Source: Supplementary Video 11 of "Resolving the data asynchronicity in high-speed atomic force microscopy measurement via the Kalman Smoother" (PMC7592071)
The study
An HS-AFM tip scans a surface pixel by pixel and line by line, so one frame mixes heights recorded at different times, and a moving molecule may look distorted. The authors test a statistical method, the Kalman smoother, which estimates each whole frame from past, current and upcoming pixel data.

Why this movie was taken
It is one of two applications to real recordings. The sample is purified C. elegans centralspindlin on a surface, a complex of two ZEN4 (kinesin-6, with motor domains and coiled coils) and two CYK4. A GFP-like domain, mAG, was added to the disordered C-terminal end of ZEN4 as a topographic marker; nothing is fluorescent here. This is the smoother output (noise parameter q = 0.01), not the raw scan. Single panel, 80 × 80 pixels, axes in pixels, 0.7375 nm per pixel (about 59 nm across). Colour is height (dark low, white high; bar 25 to 40, unit not printed); black lines are height contours. Frame interval is not given.

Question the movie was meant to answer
What shape does the molecule have in the processed frames, which parts can be distinguished, and do they change over time?

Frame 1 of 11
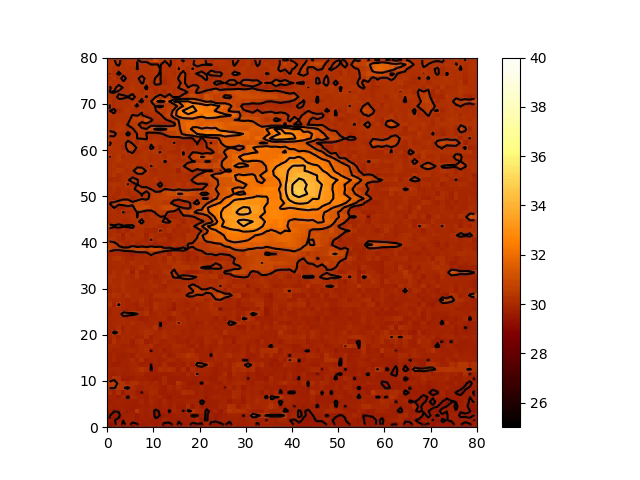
Centralspindlin is a heterotetramer of two ZEN4 kinesin-6 subunits and two CYK4 subunits. In dividing cells it bundles antiparallel microtubules at the central spindle, while full-length CYK4, which carries a RhoGAP domain, helps direct Rho signalling for cytokinesis. Here there are no microtubules: the isolated complex lies on a surface, so the movie probes its architecture and flexibility rather than its motor activity. Compact folded domains should stand higher than thin coiled coils, and the mAG barrels, tethered by ZEN4's disordered tails, should be able to wander.

The complex now lies as a compact, asymmetric body roughly 25 nm across, with two unequal globular parts whose summits are about 10 nm apart, the taller about 4.5 height units above the surface and the smaller about 3.5. These lobes are probably the two ZEN4 motor domains: in other HS-AFM work the two heads of CYK4-bound ZEN4 lay 12 ± 3 nm apart, on opposite sides of a backbone made of a neck mass and coiled coils (PMC4395295). The saddle between them may be that neck mass. Two smaller elevations, nearly 3 units high, lie off one flank, one close to the taller lobe and one roughly 20 nm from it; they may be mAG on its flexible tails, stretched along the scan lines if they moved during the scan. A thin fringe, about 0.7 units high, skirts the opposite flank.

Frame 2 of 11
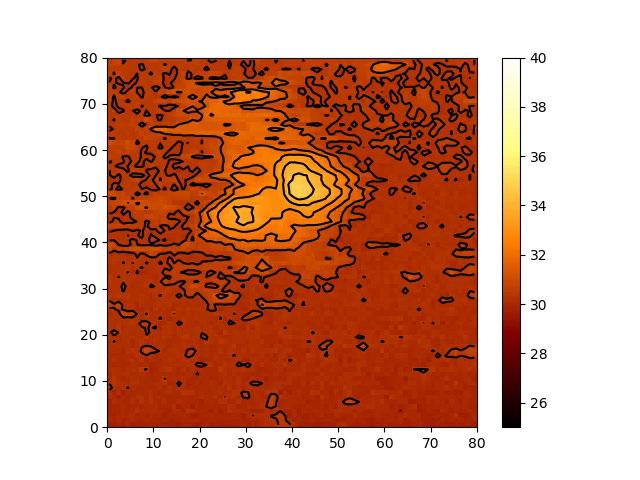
The complex keeps its globular core in place while the material beside it rearranges, which suggests a firmly adsorbed body with a looser periphery. Both lobes hold their positions, their summits still about 10 nm apart, and the taller one stays taller. A shared contour now encloses both, but the saddle still stands about 2.7 units above the surface; only the baseline rose, so no coiled coil or CYK4 movement between the lobes need be invoked.

The two small side elevations are no longer in their earlier places. A low, broad shelf now extends from the core on that side, with a ridge about 2 units high near its far edge, roughly 8–10 nm from where the outer elevation was. A tethered mAG or another flexible segment that moves between or within scans would probably blur this way, because each processed frame blends data from neighbouring scans. The ridge cannot be matched to either earlier elevation. It stands well above the scatter of the bare surface, which makes line noise a poor explanation.

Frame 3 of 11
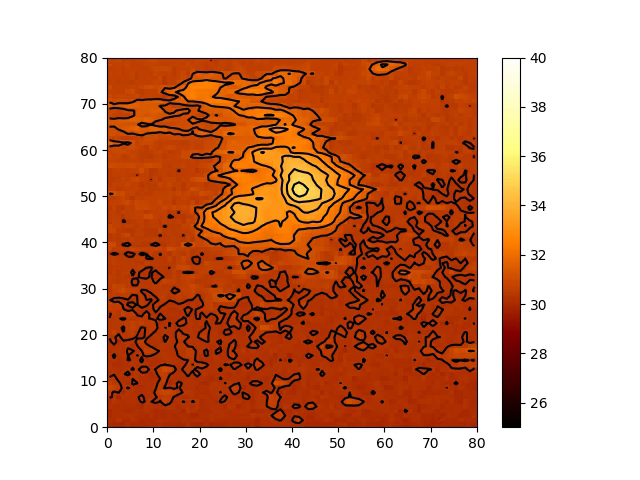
The centralspindlin core holds still for a third frame while its loose side spreads further, strengthening the picture of a stably adsorbed body with mobile attachments. Both lobes keep their places and spacing of about 10 nm. The taller one gains an inner contour and about 0.3 units, a rise small enough to come from the smoother's estimate, so it need not mean a domain has changed shape.

Beyond the core, the low shelf now carries two weak ridges: one close to the previous ridge, the other roughly 9–10 nm farther along and about 23 nm from the taller lobe. They could be the two mAG domains on ZEN4's disordered tails, or one tag caught at different positions on successive scan lines. A low band also runs along the scan lines to the field edge. The unprocessed scan shows a compact body there, about 3.4 units high and spread over several lines, so the band is probably a blended image of a real particle, perhaps an mAG tag far out on its tail, rather than line noise. No continuous tail is resolved.

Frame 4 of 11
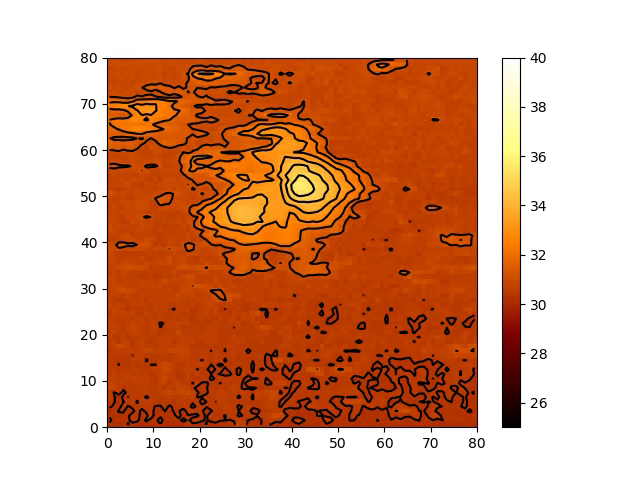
The centralspindlin periphery sorts into more distinct pieces while its core stays put. The band that ran to the field edge now has a local summit, about 28 nm from the taller lobe. A second elevation lies about 11–12 nm from it, close to the previous frame's outer ridge, while the ridge nearer the core's axis has faded. The unprocessed recording catches the edge body at full height only in the preceding scan, so its summit here is largely a blended image of where it had just been. Two separate outer elevations fit two mAG tags on ZEN4's disordered tails, or one tag moving between scan lines; a loosely bound neighbour at the edge is also possible, because the shelf linking both to the core has thinned into broken patches and no tail is visible. Closer in, a small elevation appears about 11 nm from the smaller lobe.

A low curved ridge has strengthened about 9–10 nm from the taller lobe, perhaps a flexible segment settling against the core. Both main lobes keep their places, spacing and height above the surface, so their wider inner contours come from the rising baseline. The thin fringe on the opposite flank is not new: it still stands about 0.5 units above the surface, as expected of thin protein, possibly the CYK4 coiled coil.

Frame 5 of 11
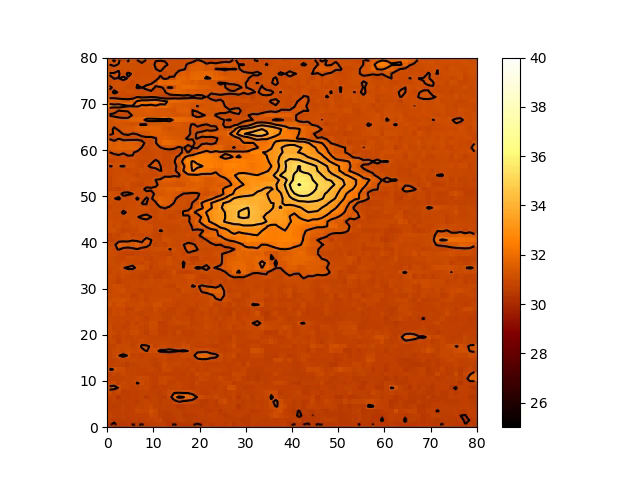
The mobile part of the centralspindlin complex moves in toward the core. The two distant elevations of the previous frame have flattened into faint streaks, while a low elevation about 11 nm from the smaller lobe, on the flank between the lobes, strengthens to about 1.7 units. The unprocessed scan just before this one shows a compact body there, about 3.5 units high, after one at the field edge in the scan before that. One mAG tag may have swung inward by roughly 12 nm between scans, or two tags may have been caught in turn. Because the smoother averages neighbouring scans, such a body fades over frames rather than vanishing at once. The loss of the edge body makes a firmly adsorbed neighbouring molecule less likely, though a loosely bound one remains possible.

The low curved ridge near the taller lobe has become a compact elevation about 11 nm from that lobe's summit, with a shallow groove between them. This could be another tag drawn in close, or a coiled-coil segment.

Both core lobes keep their positions, roughly 10 nm spacing and height above the surface. The thin fringe opposite keeps its outline and stands about 0.6 units above bare surface on the same scan lines, which drift cannot explain. In other work the CYK4 coiled coil projects from the neck on the side opposite ZEN4's tail (PMC4395295), so it is a plausible candidate.

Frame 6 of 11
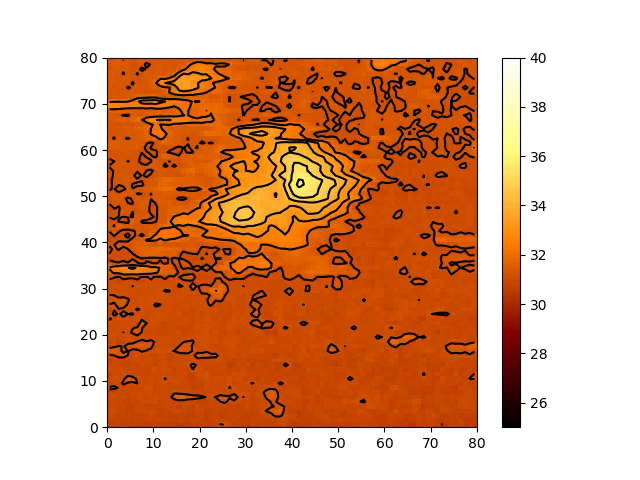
Mobile parts of the centralspindlin complex now appear in two directions. A compact elevation stands about 24 nm from the taller lobe, where the last frame held only faint streaks; the unprocessed preceding scan shows it at about 3.7 units, as tall as the smaller lobe, as an mAG tag far out on ZEN4's disordered tail might look. On another side, a low arm has begun to extend beyond the smaller lobe, reaching about 15 nm from its summit, and a separate streak lies farther out at the field edge. Both are strong in the current unprocessed scan, so a tag or flexible segment has probably swung round to this side. No tail is visible, so a loosely bound separate molecule remains possible.

The low elevation on the flank between the two lobes has largely gone, as expected if the part there moved away. The elevation beside the taller lobe stays about 10–11 nm away but stands out less from the shelf.

Both main lobes hold their places, and their saddle is nearly unchanged above the surface. The edge streak sits on the same scan lines as the thin fringe opposite the mobile flank, so one contour joins them, but the surface on the other side of the core is level there. The streak is therefore not a line-height offset, and the fringe itself remains about 0.7 units high.

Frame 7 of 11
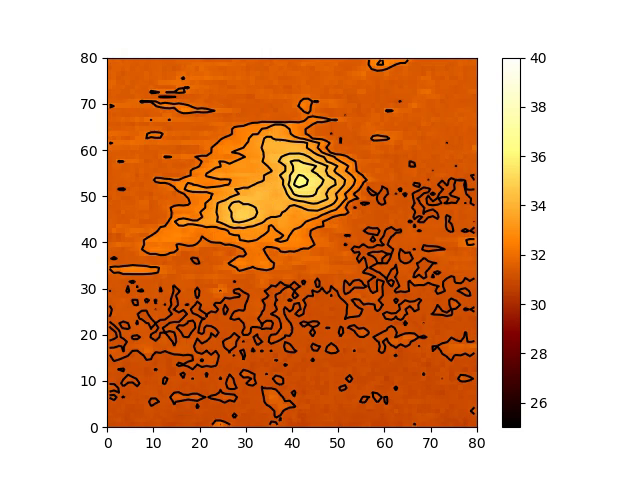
The centralspindlin complex keeps its core fixed while material fills in along the flank and beyond the smaller lobe. The outer elevation, about 24 nm from the taller lobe a frame ago, has dropped to faint streaks along the scan lines. A tethered mAG leaving its place would do this, but so would a loosely bound molecule departing, and no tail shows which.

The elevation beside the taller lobe no longer has its own summit and blends into a broader, smoother shelf that now spans the flank between the lobes. Part of that shelf, about 9 nm from the smaller lobe, has risen by more than 1 unit since the last frame, and the unprocessed scan shows compact bodies about 3 units high on this flank; one or both mAG tags may have been drawn in here, blurred together by the smoother. The arm that began beyond the smaller lobe last frame is clearer and reaches about 16 nm from that lobe, perhaps a flexible segment still lying outward.

Both lobes keep their places and spacing of about 10 nm, as expected of firmly held folded domains. The low fringe opposite loses part of its contour only because the rising background crosses the same contour level; it still stands about 0.5 units above the neighbouring surface, which supports thin protein there.

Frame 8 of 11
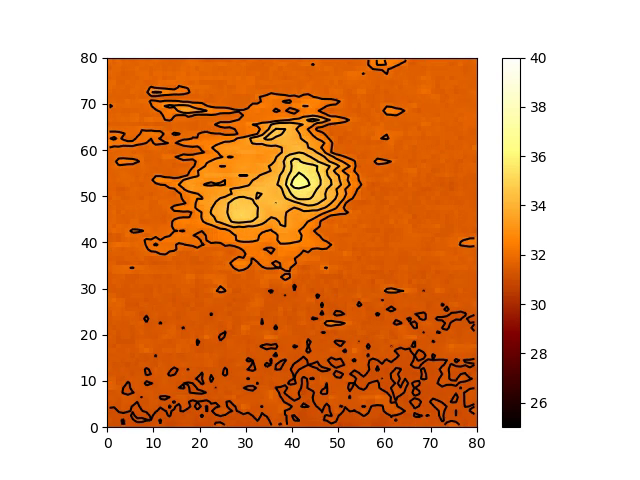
The looser side of centralspindlin redistributes again while its core stays fixed. A low elevation about 22 nm from the taller lobe regains a small summit where the last frame held only streaks. A part of the complex in this outer region again favours an mAG tag roaming a limited area on ZEN4's disordered tail over a chance passing molecule, although the summit is only about 1.5 units high and lies a few nanometres from earlier ones. A low shelf now joins it to the core, but the bare surface also reads slightly higher, which could merge the contours without any tail being resolved.

A summit also stands out again about 9 nm from the taller lobe, where the height has grown from about 2 to nearly 3 units above the surface. A flexible segment, perhaps an mAG tag, has probably settled there. Low material spreads farther past it, perhaps a mobile segment smeared along the scan lines. The arm beyond the smaller lobe fades to about half its height and, once the raised baseline is removed, has shortened to about 11 nm, as if the segment had left and only its trace remained in the blended frame.

Both lobes keep their places and spacing of about 10 nm. The thin fringe on the opposite flank persists at about 0.5 units.

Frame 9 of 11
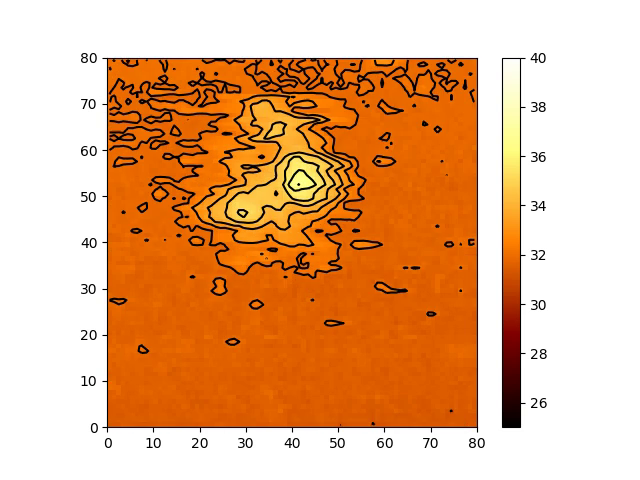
The centralspindlin periphery gathers closer to the core: the segment beside the taller lobe now forms a raised arm with its own summit about 9 nm from that lobe and reaching to roughly 14 nm. One flexible part, possibly an mAG tag, may have been drawn in against another segment, or a single segment may have moved during the scan. The unprocessed preceding scan shows the same compact arm, about 3 units high, with almost nothing farther out, so both tags may lie here together. The outer elevation near 22 nm has meanwhile broken into streaks along the scan lines, so an inward-moving tag is possible, though no path was caught.

The shelf between this arm and the smaller lobe has retreated, and the thin arm beyond the smaller lobe has broken up. The background has risen again, which should widen contours, so these losses more likely reflect moving material than drift.

Both lobes keep their spacing of about 10 nm. The smaller lobe's new inner contour fits the raised baseline, and the saddle's gain of about 0.15 units is too small to show domain movement. The fringe along the core's opposite side traces a broader outline only because the baseline rose; it keeps its height of about 0.5 units, as a fixed thin part would.

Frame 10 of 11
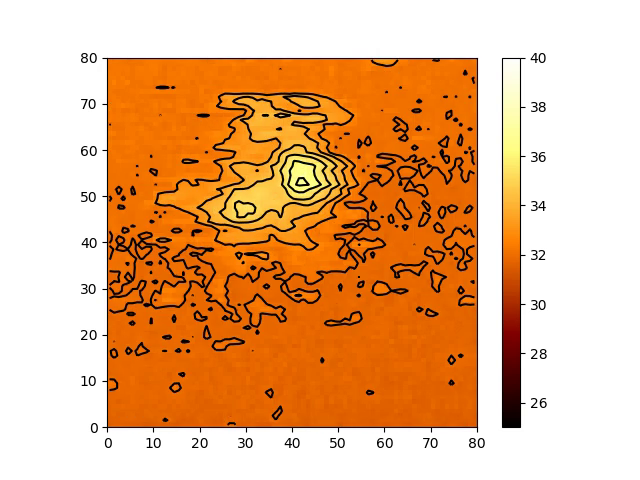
The segment beside the taller lobe of centralspindlin loosens again. Its sharp summit about 9 nm from that lobe drops by nearly a unit although the background has risen, so drift does not explain the loss. Low material now spreads along the scan lines at the arm's far end, with a weak ridge about 13 nm from the lobe and a nearly straight outer border. The bare surface on either side shows no step at that line, so the border is not a line-height offset: a flexible segment, possibly an mAG tag, was probably there for one set of scan lines and had moved by the next.

A tapered arm again reaches about 14 nm beyond the smaller lobe. It points in a different direction from the earlier one, its tip some 7 nm away from the old tip, so a flexible part has returned to this side of the core but not to the same spot. No elevation is resolved in the outer region.

Both lobes keep their places and roughly 10 nm spacing. The fringe opposite loses its outline among background contours because the baseline crosses a contour level there; its height, about 0.4 units above the neighbouring surface, is close to before, which still favours thin protein over drift.

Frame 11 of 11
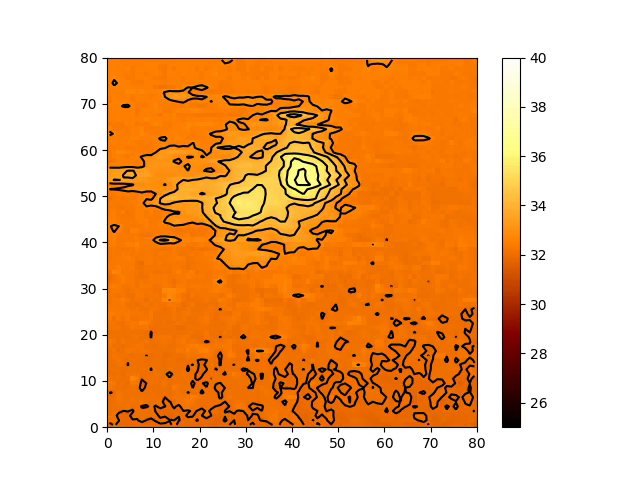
The flexible side of centralspindlin redistributes once more around an unmoved core. Low material beyond the smaller lobe, a tapered arm one frame ago, has broadened and now reaches the field edge, about 22 nm from that lobe. The unprocessed scan shows compact bodies more than 3 units high along this path, so the spread is more than line noise or a raised background. A disordered ZEN4 tail with its mAG tag, swinging outward during the scan, would probably look like this; a loosely bound molecule remains possible.

The material beyond the taller lobe has pulled back despite the rising baseline: its far shelf has broken into streaks along the scan lines, leaving a weak ridge about 9–10 nm from the lobe. This loss fits a moving segment better than drift.

Both lobes keep their places, about 10 nm apart; the smaller one's wider inner contour fits the higher baseline. Across the movie, the processed frames distinguish two stable, unequal lobes, a faint fixed fringe on one flank, and a changing periphery on the other. Their arrangement fits two ZEN4 heads with a CYK4 coiled coil and ZEN4 tails on opposite sides of the neck, but no frame resolves a tail or securely identifies mAG.

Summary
Centralspindlin pairs two ZEN4 kinesin-6 subunits with two CYK4 subunits. In dividing cells it bundles antiparallel microtubules and helps direct Rho signalling. Here, isolated on a surface without microtubules, it behaved as a firmly adsorbed core with a restless periphery. No frame interval is given, so timing is by frame number; published recordings of a similar tagged complex, at nearly the same field and pixel count, took 140–200 ms per frame (PMC4395295).

From frames 1 to 11 the core kept two unequal lobes, about 10 nm apart. They stood about 4.5–5 and 3.3–3.6 height units above the surface, as the background rose by about 2 units. A thin fringe, about 0.4–0.7 units high, stayed on one flank throughout.

Smaller parts on the other flank changed in every frame. Outer elevations about 20–28 nm from the taller lobe were resolved in frames 1–4, 6 and 8. A part moved in beside the core in frame 5; an arm grew beyond the smaller lobe in 6–7 and faded in 8; an arm formed beside the taller lobe in 9 and loosened in 10; low material reached the field edge in 11. Tethered mAG tags sweeping around the core would probably look like this.

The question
The movie answers this largely, without naming the parts. The processed molecule is a compact, asymmetric body about 25 nm across, with two unequal lobes joined by a lower saddle. These barely change. The fixed thin fringe is a third part. The mobile parts change position beyond what height drift or line noise explains. Comparison with the unprocessed recording shows what the smoother did: a part caught at about 3–4 units in one scan is spread over two to four processed frames at roughly half that height. The apparent alternation of sharp and blurred periphery is therefore partly blending, and the unprocessed scans show these parts at a new place almost every time. The movie does not trace a tail or securely identify mAG.

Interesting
First, the mobile parts and the fixed fringe lie on opposite sides of the line joining the lobes. In other HS-AFM work ZEN4's tail and the CYK4 coiled coil leave the neck on opposite sides, with heads 12 ± 3 nm apart (PMC4395295). The lobes may thus be the heads, the saddle the neck and the fringe CYK4. Confidence is high for the arrangement, moderate for the heads, low for CYK4. Constructs lacking mAG or the CYK4 coiled coil would test it.

Second, the lobes stay unequal in height, with no swapping. They could be matching motor domains held at different tilts, or different domains. Confidence is high for the difference and low for its cause. Simulated AFM images from structural models would help.

Third, a small elevation at the field edge, about 23 nm from the taller lobe and away from the mobile parts, stays in one place in every frame. It is perhaps a bound fragment or surface defect. Its stability shows that the periphery's changes are not whole-field motion. Confidence is high for its fixity and low for its identity; a wider scan would check this.

